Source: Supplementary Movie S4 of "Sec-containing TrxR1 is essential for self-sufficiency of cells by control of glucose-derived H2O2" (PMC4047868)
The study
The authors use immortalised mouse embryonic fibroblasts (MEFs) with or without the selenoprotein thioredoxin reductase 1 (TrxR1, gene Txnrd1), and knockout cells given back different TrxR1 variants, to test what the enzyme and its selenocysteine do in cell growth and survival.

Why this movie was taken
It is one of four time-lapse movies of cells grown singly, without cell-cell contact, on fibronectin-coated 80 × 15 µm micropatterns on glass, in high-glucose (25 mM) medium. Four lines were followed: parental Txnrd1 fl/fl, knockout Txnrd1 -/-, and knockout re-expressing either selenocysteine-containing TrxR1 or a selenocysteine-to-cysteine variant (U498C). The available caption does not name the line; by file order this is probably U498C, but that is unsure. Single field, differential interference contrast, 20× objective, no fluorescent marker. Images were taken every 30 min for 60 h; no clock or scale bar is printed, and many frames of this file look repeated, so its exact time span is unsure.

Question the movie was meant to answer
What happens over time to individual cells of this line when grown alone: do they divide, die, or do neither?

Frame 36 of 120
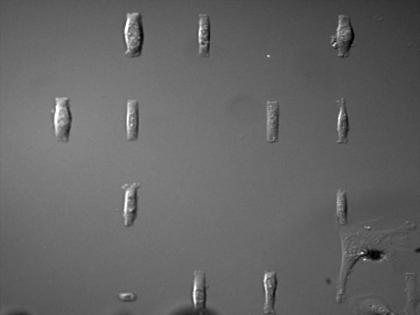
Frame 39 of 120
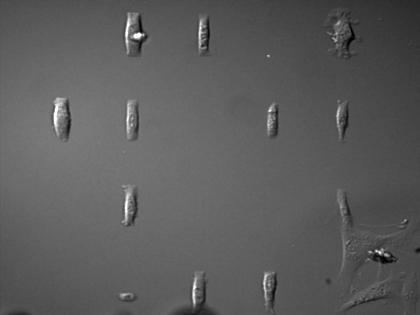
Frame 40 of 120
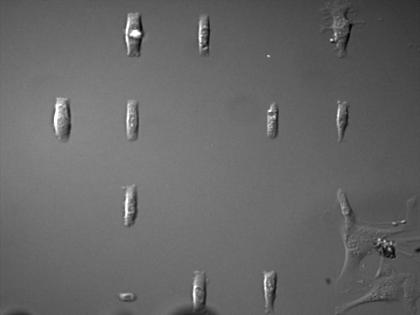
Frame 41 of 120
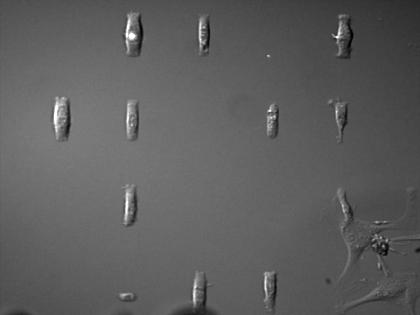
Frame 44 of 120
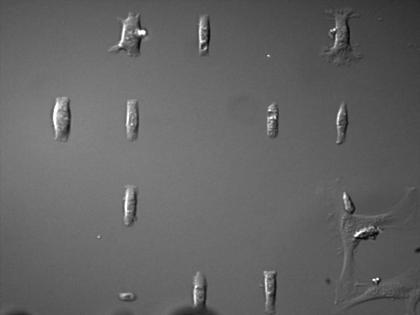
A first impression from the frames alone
An escaped cell appears to undercut a resident fibroblast and take its adhesive island. Seen: the sheet reaches the lower end of the resident's strip (about 35-36). The resident tilts at 37, and its lower end looks continuous with the sheet until about 41. It then becomes a refractile wedge at 42-46, with a thin halo around it, and is turned crosswise by 48, when the sheet has square corners matching island ends. Established: fibroblasts pull on their neighbours through cell contacts. Inference: one cell may slide beneath another and compete for integrin sites, or it may fuse with or begin to engulf the resident. Loss of anchorage caused by another cell would be a non-autonomous route to death in an assay meant to test single cells.

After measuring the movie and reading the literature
An escaped fibroblast displaces a neighbour from its island
In one clear case, a fibroblast that escaped its adhesive strip touched a neighbour, which tilted within two frames, became a compact bright body by the seventh and lost its strip to the newcomer; most other contacts examined ended in sharing or were less clear, so this is an occasional outcome whose mechanism and link to death are untested.

First, what could not be tested. There is no membrane label, side view or death dye, so undercutting and the cause of death stay open. The clear, fast event is 1 of 9 cell contacts examined by eye.

The assay was meant to keep every fibroblast alone on its strip. Here a bottom-right cell leaves its strip at about 29-30, spreads as a ruffled sheet and touches the resident above at 35-36. Before that the resident is upright, within 5 degrees over frames 1-34. A line fit gives 3 degrees or less through 36 and 11 at 37, with image shift of 0.2 pixel. By 42 it is a bright compact rod, and a lamella continuous with the invader lies beside and above it. At 47-50 the invader's straight edge sits where the resident's edge had been, and the rod lies crosswise on its border. The observation holds.

I infer that contact dislodged the resident, from timing and geometry. Fusion is unlikely, because the rod stays a separate body; it also stays on the invader's rim when the invader rounds up at 58-60. Some measurements do not help: the resident's contrast fell before it rose, the line fit failed at 42-44, and it was not run on control cells.

Death may be unrelated. An untouched neighbour shortens abruptly at 39, and others round up without contact.

In the same movie a second resident loses its strip at 63-72, survives as a spindle and breaks down only at about 83. A third contact, at 76-80, is harmless. In S3, 2 of 4 residents lose their strip, but neither is clean: one invader already carried a round body that could be the body seen later, and the other resident was already compact before contact. The other two share their strips. In S1, 0 of 2 are lost. S2 shows no contact in the sampled frames. Total: 4 of 9, with 2 clean. Line identities rest on file order, so no comparison between lines is made.

The paper calls these cells devoid of cell-cell contacts and plots their deaths; the passages and Fig. 5 mention no escape or displacement. The nearest opened paper, PMC7810754, shows neighbour lamellipodia under dying epithelial cells. What is left as new is a single fibroblast example without visible prior death. The practical point is modest: some contacts break the single-cell premise, but nothing here shows that they change the paper's death counts.

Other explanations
1) Coincident spontaneous death, vacated ground then filled: 20%. For: untouched R2c4 shortened from 49 to 39 px at frame 39; R3c2 rounded at 86-88 before the approaching cell reached it, and a bottom-row cell rounded at 96-98. Against: the tilt follows contact by 1-2 frames and there was no earlier shortening; R2c4 shrank upright. 2) Resident already weak, contact finishing it: 30%, overlapping with the main explanation; outline steady at 10-34, but viability is unknown. 3) Fusion: under 5%; a separate bright body persists to about 80. 4) Engulfment: 5-10%; the rod remains on the rim at 58-72. 5) The halo belongs to the resident: 10-15%; it joins the invader's granular body at 42-43. 6) Stage drift or spliced frames: excluded at this size by checks. Focus change: not measured, but other cells in the crop keep their outlines.

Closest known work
Nearest opened: PMC7810754 (passages). In MDCK epithelium, neighbours extend basal lamellipodia under an apoptotic cell and help expel it. Same: a neighbour's lamella takes the substrate as a cell leaves. Different: epithelium, and apoptosis precedes protrusion. Left as new: only one clear example between separated fibroblasts on islands, with no visible death beforehand. Abstracts only: PMC5988567, neural-crest contact disassembles matrix adhesions, but cells separate; PMC12110144, spheroids push mesothelial cells away, but as clusters of another cell type; PMC3791455, macrophage lamellipodium lifts bacteria; PMC5161303, collisions on tracks end in reversal, sticking or walking past.

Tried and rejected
Drift and repeated frames. Line-fit tilt at 42-44, discarded as a failed fit. Contact alone being sufficient: contradicted by 5 of 9 contacts. A cell dragging a growing lump of bodies at 66-102 as further evictions: rejected, because R3c2 had rounded before contact. A line-specific effect: not supported, counts too small. Eight literature searches found no direct match; they cover titles and abstracts only.

